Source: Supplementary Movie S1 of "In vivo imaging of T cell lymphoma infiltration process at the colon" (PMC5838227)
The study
The authors inject fluorescent EL4 cells, a mouse T-cell lymphoma line, into the tail vein of mice with an intact immune system (C57BL/6J), and later image the colon of the anaesthetised animals by two-photon microscopy to follow single cancer cells in a secondary organ.

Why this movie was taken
It is the real-time recording of EL4 cells in small blood vessels next to the crypts, in the lamina propria of the colon mucosa. The EL4 cells stably express EGFP (green). In the matching figure, the mouse was imaged 10 days after injection of 500,000 cells and vessels were labelled with red rhodamine B-dextran; the two frames seen show only green, so vessel walls and crypts cannot be located directly. Single panel, 59 frames. The text describes about 1 h of observation, but the frame interval is not stated and no clock or scale bar is visible. The black margins differ between the first and last frames; the paper does not explain this (possibly drift correction, unsure).

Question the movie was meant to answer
What do individual EL4 cells in the small vessels of the colon do over time, in position and in shape?

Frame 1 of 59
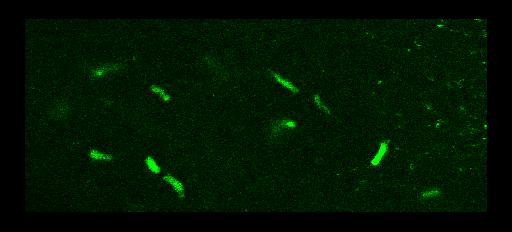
The colon mucosa is built from tube-shaped crypts, and in the lamina propria between them a mesh of fine capillaries feeds the epithelium. Blood normally pushes cells through this mesh, and leukocytes wider than the lumen must deform to pass. Here the travellers are EL4 lymphoma cells, tail-vein injected and, in the matching experiment, already 10 days in the host. Cytosolic EGFP fills each cell, so its outline reports how the cell body is shaped. The movie asks whether these cells stay lodged, creep along the vessel, get swept away or change shape.

About ten EL4 cells are present, scattered singly, and most are elongated rods with blunt ends, some slightly bent. Lymphoma cells are typically round in suspension, so these are probably squeezed into narrow capillaries and moulded by the walls, although active migratory polarisation could also lengthen them. Two cells lie almost end to end along one line, as if sharing a vessel, but the unlabelled walls leave this an inference. Dimmer, blurred cells probably sit at other depths or express less EGFP. The tiny specks to one side are too small to be whole cells and could be autofluorescence or fragments. One frame cannot tell arrest from slow movement.

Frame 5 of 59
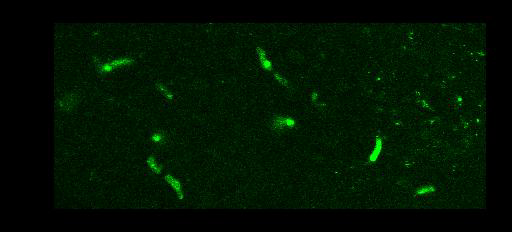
Most EL4 cells stay lodged in this interval, while one or two sites exchange cells abruptly, as expected if blood flow carries cells quickly between stops. The tight pair, the stoutest rod and the cell with a blunt head and diffuse tail all hold their places relative to one another, so the shifting field is tissue drift rather than migration.

By frame 2 a bent cell has appeared end to end with an upper-middle rod that itself stays put, and it remains there. It probably came along the same vessel and stopped behind its neighbour, which favours a shared capillary, although rising into focus could look similar. The isolated rod beside the pair dims in frame 2 and is gone by frame 3, just as a faint spot appears above the pair and then brightens into a compact, rounded profile. These could be one relocating cell, but no path links them. The compact profile may be a rounded cell or a rod seen end-on. Other brightness changes probably include depth shifts.

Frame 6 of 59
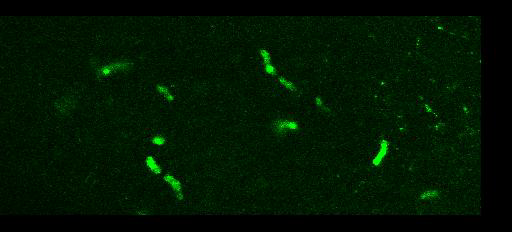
The EL4 cells remain lodged: every cell seen in the previous frame has a counterpart here, and none clearly arrives or leaves. The end-to-end pair barely moves, whereas the stout rod, its neighbour near the specks and the head-and-tail cell all shift together by a small, similar amount. Cells crawling independently would not share a direction like this, so the mucosa is probably stretching or tilting slightly with breathing or gut-wall movement. A tilt would also explain why the pair brightens while the rod near the specks and the cell at the opposite upper edge fade.

Shapes change only slightly. The compact cell above the pair is now a short oval, which fits a rod seen obliquely as well as a rounded cell lengthening. The upper-middle cell shows two lobes joined by a narrow waist, perhaps a cell pinched by its vessel or two cells touching. The stout rod keeps its length and straightens a little, as expected if its capillary flexes with the tissue.

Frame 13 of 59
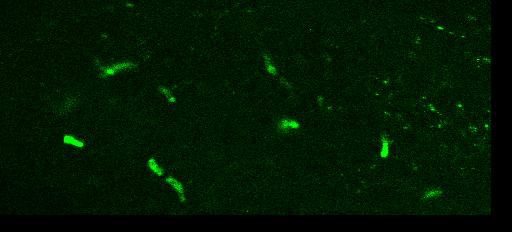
EL4 cells again exchange at a few sites while most stay lodged, so residence in these vessels can begin or end suddenly. The compact cell above the pair is present in frame 7 and gone by frame 8, while the pair beneath it holds its place; it was probably released into flow, though a local loss of focus is possible. In frame 12 a very bright cell appears in a previously empty spot to one side of the pair, broad and roughly triangular, and by frame 13 it is a rod with one thicker end. Nearby cells change little, which favours arrival over focus drift. The lengthening fits a soft cell moulded as it enters a narrow capillary, although active polarisation or rotation could also produce it. Nothing links it to the departed cell.

The stout rod changes more slowly. Its lower end moves up by about a fifth of the cell's length relative to both the far rod and the central cell, while its upper end barely advances and dims. The retreating end stays bright and sharp, so the cell is probably sliding into a stretch that turns out of the focal plane, although a contracting rear is possible. The upper-middle chain fades as the central cell brightens slightly, which fits tissue tilt.

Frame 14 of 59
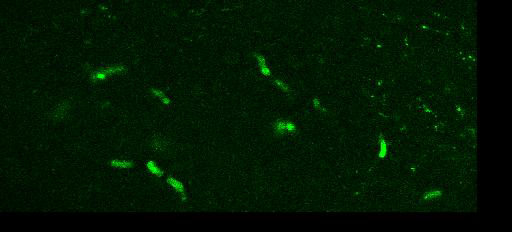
The newly arrived EL4 cell is probably still travelling: its spot is now empty, and a single rod lies about two cell lengths away, heading for the lodged pair but still about half a cell length short of it. The pair stays put and the tissue higher in the field shifts slightly the other way, so drift cannot explain the move. The isolated rod of frames 1–2 lay on this same line, which favours one capillary leading to the pair. If this is one cell, it went from broad and triangular (frame 12) to wedge (frame 13) to slender, even-width rod, as expected when a soft cell is pushed into a narrowing capillary towards an occupied stretch. It is also dimmer, perhaps from a change of depth. One cell leaving as another arrives remains possible, and without a frame interval flow cannot be separated from crawling.

The upper-middle chain regains its second cell, supporting a focus change rather than loss in frames 12–13. A faint haze has returned above the pair, near where the compact cell vanished, so that cell may have left focus rather than been released.

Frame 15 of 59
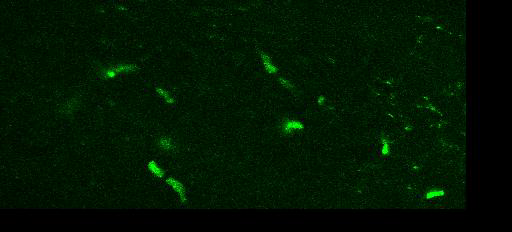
The EL4 cell that had paused just short of the lodged pair has probably moved on. Its slender rod is gone, while both members of the pair, half a cell length beyond it, keep their places and brightness. A general loss of focus is therefore unlikely, and a brief stop followed by release into flow fits better, although the exit itself is not seen.

The haze above the pair gathers into a compact but still blurred profile at the same moment. Because it was already visible alongside the rod, it is more likely a second cell rising back into focus, which weakens the earlier reading that the compact cell was released by frame 8. The same swap, rod lost and compact profile gained, occurred in frames 1–5, so two cells at different depths could also be alternating in focus.

Elsewhere, the cells stay lodged. The central cell's bright part lengthens. The stout rod loses about a quarter of its signal as its upper end dims and its lower end edges up again, so it is probably still slipping out of the focal plane. Unequal shifts across the field suggest that the mucosa is still deforming.

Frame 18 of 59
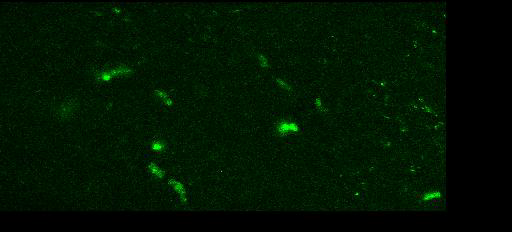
The stout rod near the specks is gone by frame 16 and does not return, completing a gradual withdrawal rather than a sudden release. By frame 15 its visible length had fallen from the start by more than a third and its signal by more than half, while its lower end had moved up by about a third of the original length relative to both the far rod and the central cell. Its teardrop outline with a faint upper taper was therefore the last bright part of a cell whose far end was already dim. It probably slid along a vessel that turns out of the focal plane, although the final step could be release into flow. The far rod also dims in frame 16, so some focus loss occurred, but it holds its place and partly recovers, as do several specks, without the stout rod reappearing.

The compact cell above the pair gradually brightens, becoming sharp only now, as the pair and the upper-middle chain dim. This gradual, opposite change supports a resident cell tilting into focus, not a fresh arrival. The central cell keeps its bright head and also brightens, and no other lodged cell clearly crawls.

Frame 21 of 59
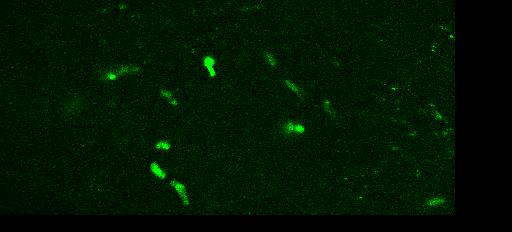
Another EL4 cell has probably lodged abruptly. An intensely bright cell appears in frame 20 between the long, dim-tailed cell at the outer flank and the upper-middle chain, at a spot empty since a small profile lay there in frames 2–3. Its neighbours change only modestly, so arrival fits better than a rise into focus. No route in is visible. In frame 20 the cell has an irregular, broad body and a narrow stalk. By frame 21 the body has rounded, while the stalk stays slender and the cell barely moves beyond tissue drift. Probably one end is wedged in a narrow capillary and the rest, still in a wider segment or branch, is relaxing; a polarised cell with a uropod could look similar. Unlike the arrival of frames 12–14, it has not yet moved on.

The compact cell above the pair lengthens from round to a short, two-lobed oval as the pair brightens. Tilt probably contributes, though real deformation is possible. The second chain cell nearly vanishes in frame 19 and returns in place, so that loss was focus.

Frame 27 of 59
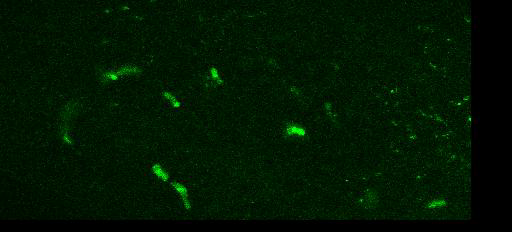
The EL4 cell that lodged in frame 20 is probably squeezing forward through a tight segment while also leaving the focal plane. Its round body shrinks as the stalk's far end widens, giving an hourglass by frames 23–24. The cell then becomes a slender rod, with a faint second prong at its leading end from frame 25. It advances only about half a cell length beyond tissue drift, so my earlier idea of a body simply relaxing behind a wedged end looks incomplete. Its signal falls to about a third while the short rod beside it does not dim overall, so part of the cell has probably moved deeper and some of the thinning may be loss of focus. The fork may be a cell straddling a capillary branch; pressure or active crawling could drive this.

The compact cell above the pair bends in frame 23 and is gone in frame 24. The pair dims then too, but recovers in frame 25 without it, favouring release, although this site has recovered before.

In frame 27, the faint haze on the outer flank becomes a long, bright-tipped arc, perhaps a cell or cells in a curved vessel beside a crypt. Its tip lies close to where the frame 12 cell arrived, so the two may share a vessel. A dim round profile also appears near the far rod, possibly an out-of-focus arrival. The others stay lodged.

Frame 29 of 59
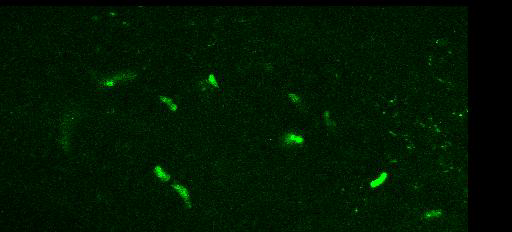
An EL4 cell has probably settled abruptly into a narrow capillary near the far rod. An intensely bright, gently curved rod with blunt ends and even width fills a spot that was empty in frame 28, as expected of a soft cell moulded by a thin, bent lumen. It lies almost where the stout rod sat until frame 15, so the same segment has probably caught a second cell. The dim round profile seen nearby in frames 27 and 28 disappears at the same moment, about one to one and a half cell lengths away after allowing for tissue drift. It may be the same cell, held out of focus in a wider segment and then pushed into the capillary, but an unrelated arrival alongside a loss of focus is possible. Neighbouring cells do not brighten comparably, so tilt alone is unlikely.

The cell that lodged in frame 20 is now a short wedge and makes no clear advance beyond drift, so its squeezing has slowed or paused. The outer arc loses its bright tip but remains a long, blurred curve, unlike the round haze before frame 27, so a cell may have joined it below or above the focal plane. The other cells remain lodged.

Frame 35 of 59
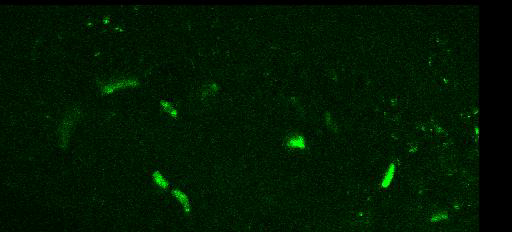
The EL4 cell that appeared near the far rod in frame 29 creeps slowly along its probable capillary. Relative to the far rod, both ends advance together by under a fifth of a cell length between frames 29 and 34 as the cell straightens and turns more upright, while its length stays almost constant. It looks about a quarter longer in frame 35, but the tissue on that side jumps in the same frame and the central cell is broadened too, so movement during the scan is the likelier cause than a real stretch. The gradual advance is far slower than the abrupt arrivals; pressure behind a tight fit or active crawling could drive it.

Another rod-shaped EL4 cell appears below the pair, at the field edge, in frame 31 only. The pair holds its place between frames 31 and 32, so drift cannot explain the loss; this is probably a very brief stop in transit.

The cell that lodged in frame 20 dims to a small core in frame 30, together with the pair and the short rod, and all recover in frame 31, pointing to focus. By frames 33–35 it is a small, faint hook lying across its former axis, so it has turned or mostly left the focal plane. The other residents stay lodged.

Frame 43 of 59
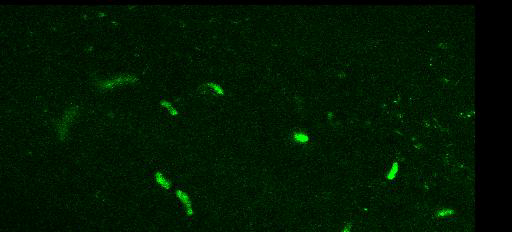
The EL4 cell near the far rod stops creeping and stays lodged as a short, blunt rod. By frame 36 it lies slightly ahead of its frame 34 position and is nearly as long as it was then, after which it makes no further clear advance against the far rod. The longer outline of frame 35 was therefore a single-frame change, and a real contraction need not be invoked.

Another cell probably arrives at the lower field edge, between the pair and the far rod. Its tip appears in frame 39, a short oblique rod shows in frame 40, and by frames 42–43 the visible part is more upright. It may be turning within a vessel, but the edge cuts it off and successive cells are possible. A small, rounded profile also lies just beyond the far rod in frames 36 and 41 only, at the same spot both times. These are probably very brief stops of passing cells at one site, although part of a resident flickering into focus could look similar.

The central cell compacts into an oval without advancing. The faint hook left by the frame 20 cell fades in frame 39, then sharpens in place into a curved rod, supporting focus change; that cell is therefore still lodged. The other residents hold their places.

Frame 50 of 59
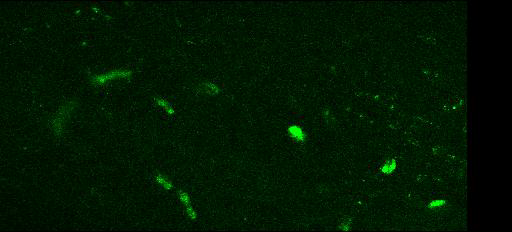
Most EL4 cells stay lodged, but one probably makes a very brief stop above the pair. A compact, sharp, bright cell appears there in frame 45 and is already gone in frame 46, while both pair members hold their places and brightness. Earlier the compact cell at this site brightened gradually, as a resident tilting into focus would; this sudden visit fits a new cell in transit better. The repeated use of the site suggests a branch or narrowing that catches passing cells, though depth change remains possible. A faint, round haze also shows in frames 48–49 between the long, dim-tailed cell and the upper field edge, perhaps another cell passing out of focus.

In frame 50 the cell near the far rod abruptly changes from a blunt rod to a broad, notched profile, without clearly advancing. It may be folding or rounding up in a wider segment. However, the far rod jumps and brightens, the central cell broadens and turns, and the frame 20 cell dims at the same moment, so a tissue tilt, or movement during the scan, probably contributes. One frame cannot show whether the new shape lasts. The lower-edge cell persists, which favours one lodged cell over successive arrivals.

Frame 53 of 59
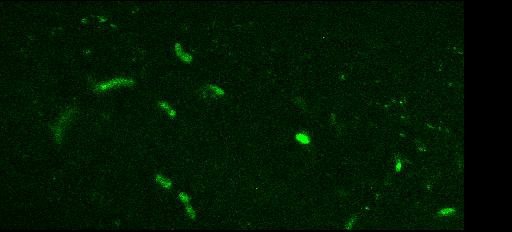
One EL4 cell has probably just arrived, while another may be resuming movement or leaving the focal plane. In frame 53 a sharp, curved rod fills a previously empty stretch between the long, dim-tailed cell and the upper field edge. The faint haze of frames 48–49 lay less than a cell length away but had gone by frame 50, so it could be an earlier, out-of-focus view of this cell or a different one. The short rod brightens only slightly, although the long, dim-tailed cell nearly doubles its signal; sudden lodging in a bent capillary still fits best, but some change of depth is likely and the route is unseen.

The notched cell near the far rod is a blunt rod again in frame 51, so its broad shape was too brief to support folding or rounding up, and tilt or motion during the scan is likelier. It then tapers in frame 52 and shrinks to a small bright core with a faint upper extension. That core lies about a quarter to a third of a cell length higher than neighbour drift predicts. The stout rod left this same site in a similar way, fading from its upper end, so the cell may be advancing into a vessel that turns out of plane, though local tilt remains possible.

The central cell stays compact and lodged, and the pair holds its place.

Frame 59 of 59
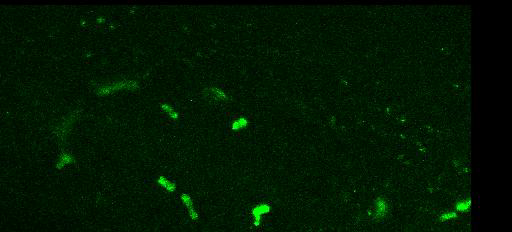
The central EL4 cell has probably been released, and a burst of cells then lodges elsewhere. Lodged there since frame 1, it has turned back and forth as a compact oval through frame 57, as if loosely gripped, and is gone in frame 58. The pair, the short rod and the frame 20 cell dim then while the long, dim-tailed cell brightens, so the tissue tilts; but the dimmed cells recover in frame 59 without it. At least four bright cells fill empty sites in frame 59: a two-lobed cell near the frame 20 cell, a hooked one farther along from the pair, a forked one at the foot of the outer arc, and one end to end with the far rod, where small profiles had flashed in frames 36 and 41. The first two could include the released cell. A pulse of flow or tissue movement may have shifted several cells, but a depth change could contribute.

The curved rod of frame 53 is gone by frame 55, so "lodging" was only a brief stop, and the lower-edge cell has faded away by frame 57. The cell near the far rod vanishes, returns at its site in frame 56 only, then a blurred profile appears farther down, exactly where one lay in frames 27–28 before the frame 29 cell lodged. The pair has outlasted all these exchanges.

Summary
Lymphoma cells wider than a capillary must deform to pass, so small mucosal vessels can hold them until pressure, cell contraction or a shape change frees them. The rod shapes of most EL4 cells fit such moulding, although the vessels are unlabelled. Two populations appear. At least five profiles, namely the lower pair, the far rod, the long, dim-tailed cell at the outer flank and the short rod below it, keep their sites from frame 1 to 59. Others appear or vanish within one or two frames: the frame 12 cell, arrivals in frames 20 and 29, the central cell lost in frame 58 after holding its site from the start, and several bright cells in frame 59. Between these extremes, some cells change slowly. The stout rod's rear moves up by about a third of its length while its front fades, until it is gone by frame 16. The frame 20 cell squeezes forward by about half a cell length, thins and dims, yet is still present as a small curved rod at the end. The frame 29 cell creeps by about a quarter of its length to frame 36 without lengthening, then stays still.

The outer haze becomes a long arc in frame 27 and remains so. The upper-middle chain loses one cell by about frame 24 and fades to faint traces by frame 43, through departure or depth change.

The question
The movie answers this partly. Individual EL4 cells do at least three things: about half of the starting cells stay lodged (frames 1–59), some stop briefly and go (frames 12–15, 31, 45, 53–55), and a few shift slowly by less than a cell length (frames 6–15, 20–27, 29–36). Shapes range from rod to hourglass, hook and compact oval. The stay-put result is clearest because the residents keep their sites relative to one another despite drift. Arrivals and releases are probable, since neighbours often hold their brightness, but routes are rarely seen and a single plane cannot exclude depth change. Shape changes confined to one frame, as in frames 35 and 50, coincide with tissue jumps and should not be read as cell contraction. Without a frame interval or vessel label, speed, flow versus crawling, and position inside vessels remain unresolved.

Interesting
1. Capture sites are probably reused. The frame 29 cell sits almost where the stout rod sat in frames 1–15, with the site empty in frames 16–28, and both fade from their upper ends before vanishing. A blurred profile occupies the same neighbouring spot in frames 27–28 and 57–59. The sites above the pair and beside the far rod also refill. A narrowing, branch or adhesive endothelium could catch cells. Fairly sure of the repeated positions, unsure of the cause; test with labelled vessels, fast depth stacks and adhesion-blocking antibodies.

2. Cells may queue. The pair lies end to end throughout, the frame 12–14 cell approaches it along a line that also held a rod in frame 1, and a new cell meets the far rod in frame 59. In the study's companion recording, an EL4 rod advances along the line of a lodged one, stops against it and becomes blunt and rounded without dislodging it. The mouse colon's capillaries form connected honeycomb rings around crypts (PMC10272736), so one lodged cell may block the next, or divert it. Sister cells remaining together after division could also explain the pair. Test by mixing two colours of EL4 cells and tracking plasma flow.

3. Slow creeping may be passive or active. The stout rod and the frame 29 cell move far more slowly than the abrupt arrivals. In artificial capillaries under pressure, breast cancer cells switched from droplet-like passage to an adhesive, migrating state (PMC9072532), but whether EL4 cells do so here is a guess. Low confidence; test with an actin reporter, myosin inhibition and simultaneous flow measurement.

